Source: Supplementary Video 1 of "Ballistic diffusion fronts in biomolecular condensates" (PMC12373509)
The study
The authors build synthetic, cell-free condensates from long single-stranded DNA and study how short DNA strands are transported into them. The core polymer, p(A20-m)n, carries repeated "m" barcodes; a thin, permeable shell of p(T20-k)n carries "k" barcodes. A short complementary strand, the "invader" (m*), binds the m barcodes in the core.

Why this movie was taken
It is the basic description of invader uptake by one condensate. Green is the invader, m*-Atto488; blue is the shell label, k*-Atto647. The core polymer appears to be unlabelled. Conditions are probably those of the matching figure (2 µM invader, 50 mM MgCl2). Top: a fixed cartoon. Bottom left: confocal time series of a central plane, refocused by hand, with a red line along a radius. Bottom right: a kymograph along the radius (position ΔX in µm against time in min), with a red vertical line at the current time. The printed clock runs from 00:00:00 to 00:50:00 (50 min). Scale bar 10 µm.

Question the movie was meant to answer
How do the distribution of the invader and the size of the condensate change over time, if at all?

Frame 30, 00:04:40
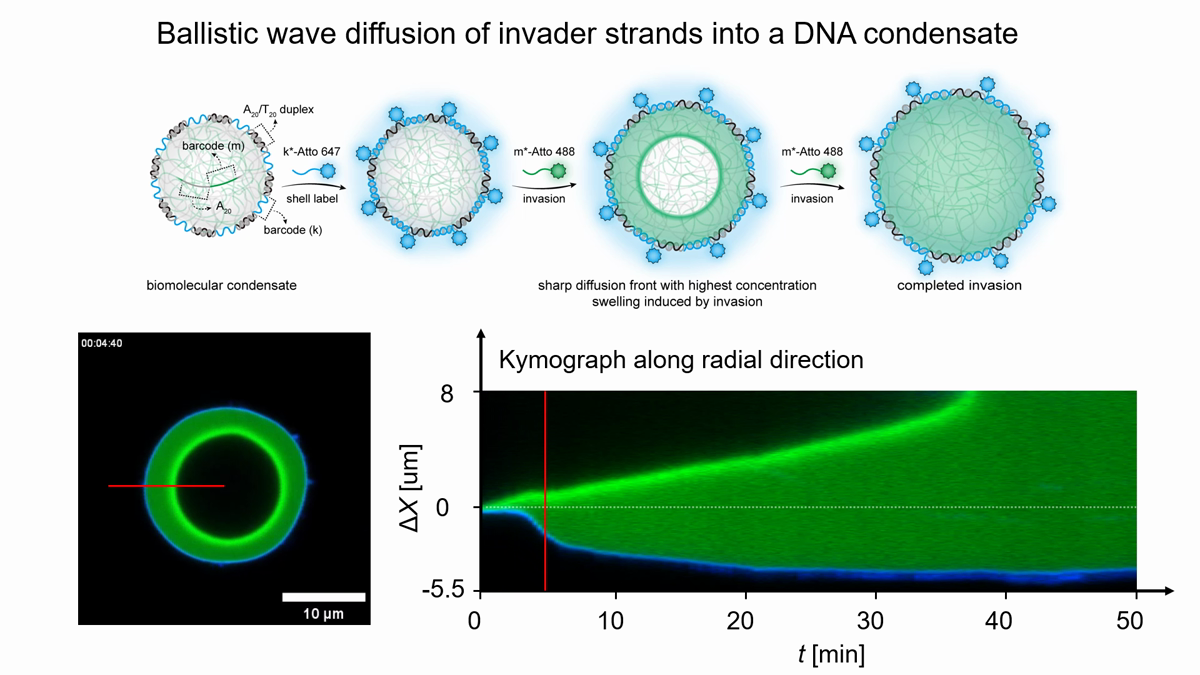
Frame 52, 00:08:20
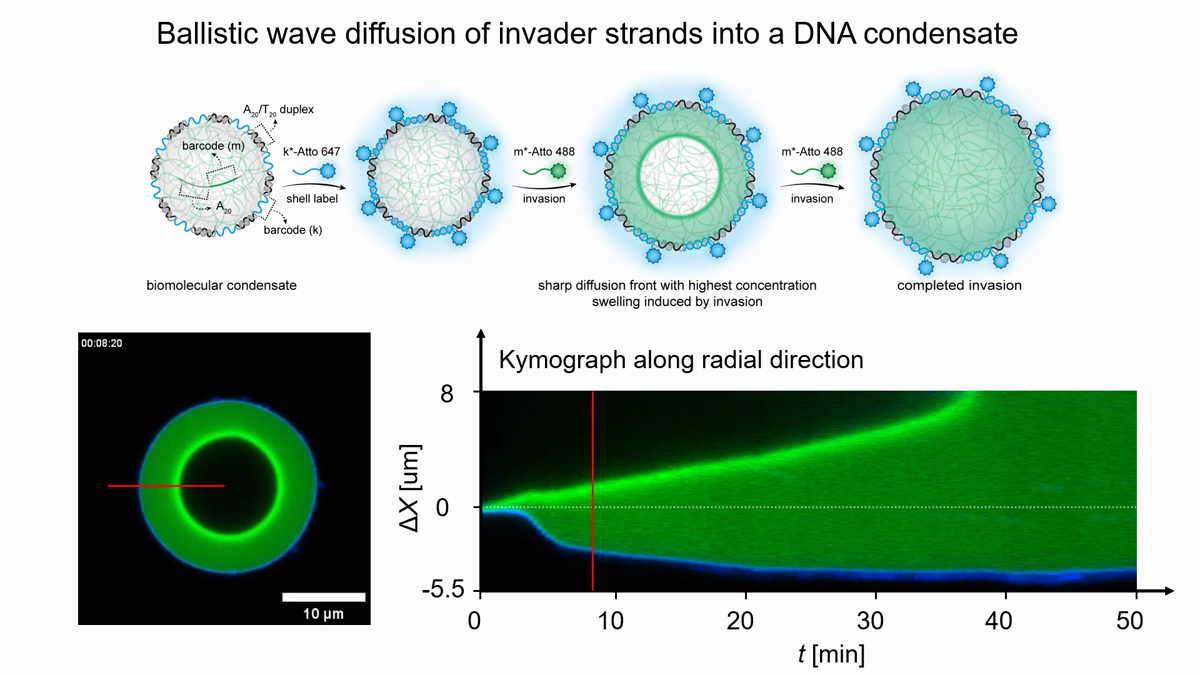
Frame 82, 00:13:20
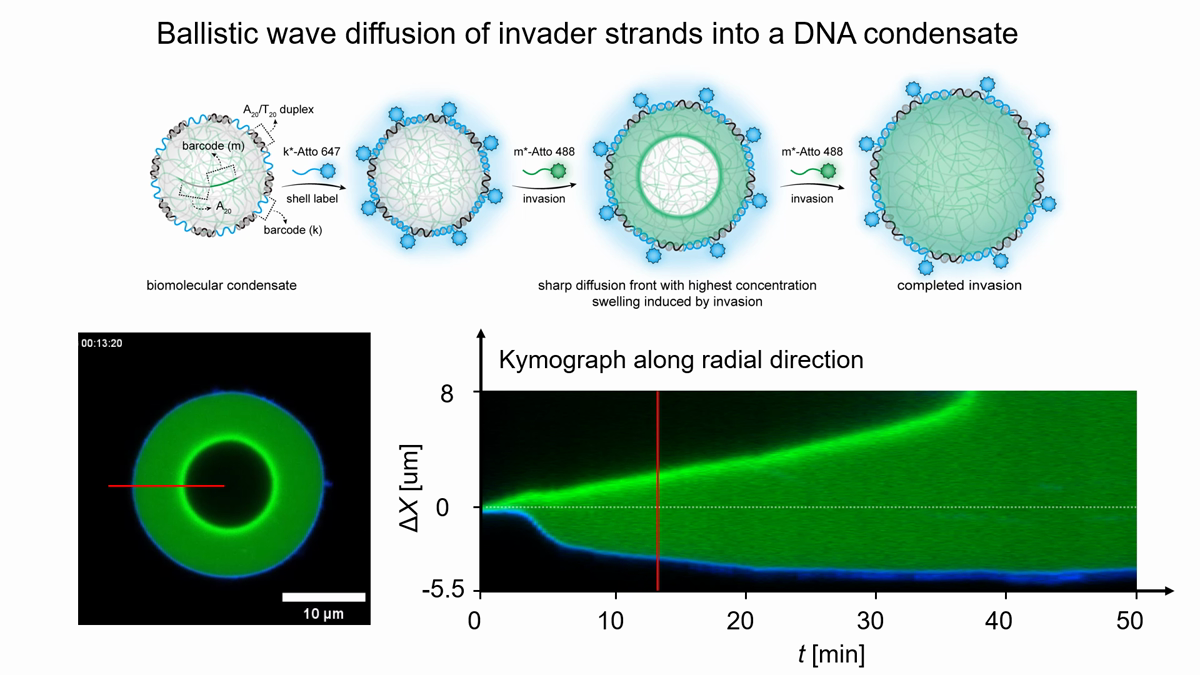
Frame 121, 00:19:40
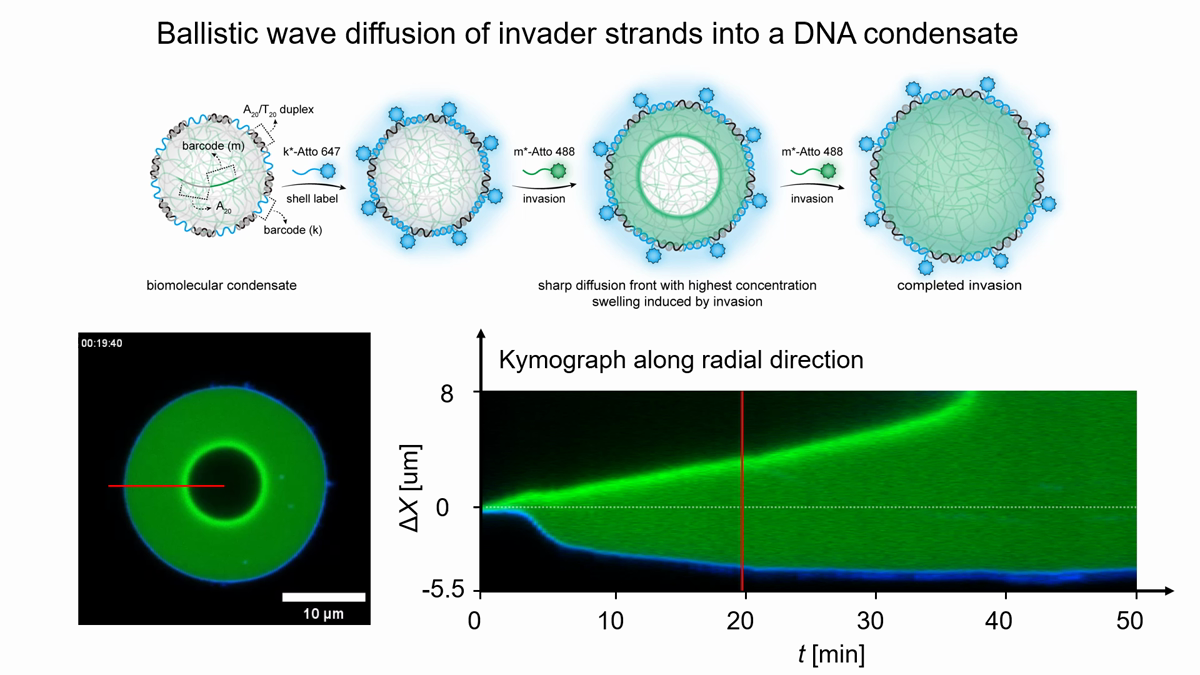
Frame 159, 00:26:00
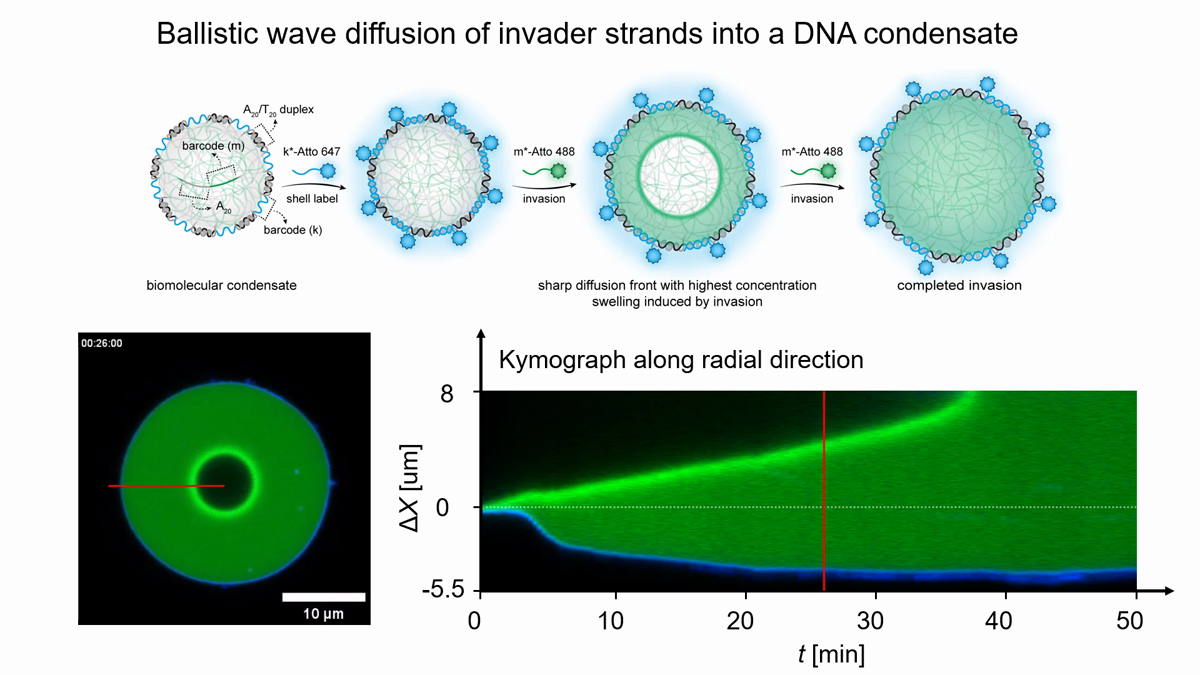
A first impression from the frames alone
The core loses cross-sectional area at a nearly constant rate (a d-squared law), so the front is not strictly ballistic. From the frames: the radii implied by the notes are about 6.75, 6.25, 5.65, 4.8, 3.8 and 2.5 µm at 4:40, 8:20, 13:20, 19:40, 26:00 and 32:20. Squared, they fall almost linearly from 8:20, by about 1.4 slowing only to 1.25–1.3 µm² per minute. Extrapolating gives closure near 37 min, which is when the ring closes. Inference: uptake then scales with core radius, like a particle fed by diffusion through a medium of nearly uniform conductance. Layer diffusion alone should make this slope roughly halve as the core shrinks relative to the outer radius, and supply through shell or bath alone would give constant volume loss, which is not seen. Layer plus an outer resistance of similar size would give this law. A fixed off-centre focal plane only subtracts a constant from radius squared, so it cannot create the linearity. The nearly straight kymograph could be the weakly curved early part of a square-root law.

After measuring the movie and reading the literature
Invading DNA front speeds up well before the end
In all four DNA condensates that could be measured, the front of invading DNA strands speeds up well before the dense core closes, and in three of them the core shrinks roughly, but not exactly, at a constant rate of cross-sectional area; what sets this pace is untested.

Two tests the mechanism needs are missing. These movies do not allow closure time to be compared with condensate size at one invader concentration, and none changes invader supply alone. One prediction also came out against the reader: a strict d^2 law requires speed to rise as 1/r from the start, but over the first 8-12 minutes speed is flat or slightly falling in the main movie (x0.92, predicted x1.11) and in Video 2 (x0.98-0.99, predicted x1.11).

What is seen is narrower. In 4 of 4 condensates measured, one per movie, the front speeds up well before the dense core closes. In the main movie it moves at 0.119 um/min near 6 min and 0.212 near 30 min, before the paper's ~33 min acceleration line. In 3 of 4, radius squared describes the core better than constant speed: exponents are 1.70-1.86 in the main movie, 1.84-2.03 in Video 2 and 1.77-1.91 in membraneless Video 4. Yet the slope of radius squared falls by 16-31% between 6 and 30 min in the main movie, depending on the edge. The fourth, 25 mM magnesium, moves irregularly with exponent near 3. So 'roughly constant area loss' holds in three condensates and an exact law in none. An off-centre focal plane cannot make the mid-course core look too large.

The cause is open. Swollen-layer plus outer resistance fits best in the three 50 mM condensates, and velocities read by eye from Fig. 4j look nearly proportional to concentration. But the 25 mM movie wants no layer term; area rate between movies falls rather than rises from 1 to 3 uM (conditions and polymer differ); the fitted permeability is about twenty times below the paper's dummy-strand value; and the shell cannot be the outer resistance where there is no shell. An interface that gets faster as the core shrinks is about equally likely. The paper's convergence effect is weaker in my simplified re-run (exponent 1.05-1.25), but that model did not swell.

The paper plots the bend in Fig. 1d and Extended Data Fig. 9e and reports late acceleration; Fig. 2 has no front-position plot in the part opened. The nearest other paper opened, PMC5312762, already describes near-constant swelling fronts with end acceleration and a supply limit in films. What remains new is a measured, intermediate shrinkage law in three DNA condensates: a modest new case of a known kind.

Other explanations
1. Interface whose own speed rises as the core shrinks (stress, loosening or pre-loading of the core): about 35%. FOR: needs no shell; interface + outer still fits to 0.1-0.5 min; irregular 25 mM case. AGAINST: fits worse than layer + outer in 3 of 4; no measurement of a changing core.
2. Constant interfacial speed with convergence only near the end (paper): about 20%. FOR: speed is flat to within 10% for the first ~12 min of the main movie and ~8 min of Video 2; the paper's 3D simulation shows some late acceleration, and PMC5312762 predicts end acceleration when precursor profiles overlap. AGAINST: speed rises well before closure in 4 of 4; my fixed-size re-run of their equations in a 7.2 um sphere gives exponents 1.05-1.25 at published D1; a v0(1+L/r) correction fits as well as layer + outer (0.07-0.08 min main and Video 2, 0.27 Video 4) but needs L of 9-50 um, larger than the core.
3. Focus or edge artefact: about 10%. Edge choice moves the exponent (1.70 against 1.86) and manual refocusing may explain the 25 mM irregularity, but two edges and an independent polymer label agree on the speed-up.
4. Pure layer or pure outer resistance: rejected in main, Video 2 and Video 4; pure outer is not rejected in Video 3.

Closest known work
PMC12373509 (source, opened): same condensates, reports linear front and late acceleration; no area law.
PMC5312762 (opened at matching passages): nearest other paper. Sharp swelling fronts in polymer films move at almost constant rate, accelerate at the end when fronts approach, and slow when supply through the swollen section becomes limiting. Same: sharp front, swollen shell, supply caveat, end acceleration. Differs: films, no binding strand, no radius-squared law in the passages read.
PMC6318656 (abstract only): DNA-hydrogel swelling by complementary strands.
Shrinking-core and d^2 kinetics are textbook (not opened). Left as new: only the measured intermediate kinetics (exponent about 1.7-2.0) in three DNA condensates. Four searches found no such measurement.

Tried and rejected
Constant speed and r^3 (poor in the three 50 mM condensates; r^3 is among the best in the 25 mM one), exact r^2 (early speed is flat). Paper's equations re-run in slab and sphere, D1 5000, 100 and 20 um^2/s: exponents 0.5-1.25 (fixed size, so not a full test). First Video 2 outer radius was wrong (scale bar and clock caught) and first Video 4 resistance fit had thin-ring outliers; both redone in a check. Failed runs: checks, part of 34. My earlier wording 'throughout' is withdrawn: the first 8-12 min are nearly constant speed in the main movie and Video 2.

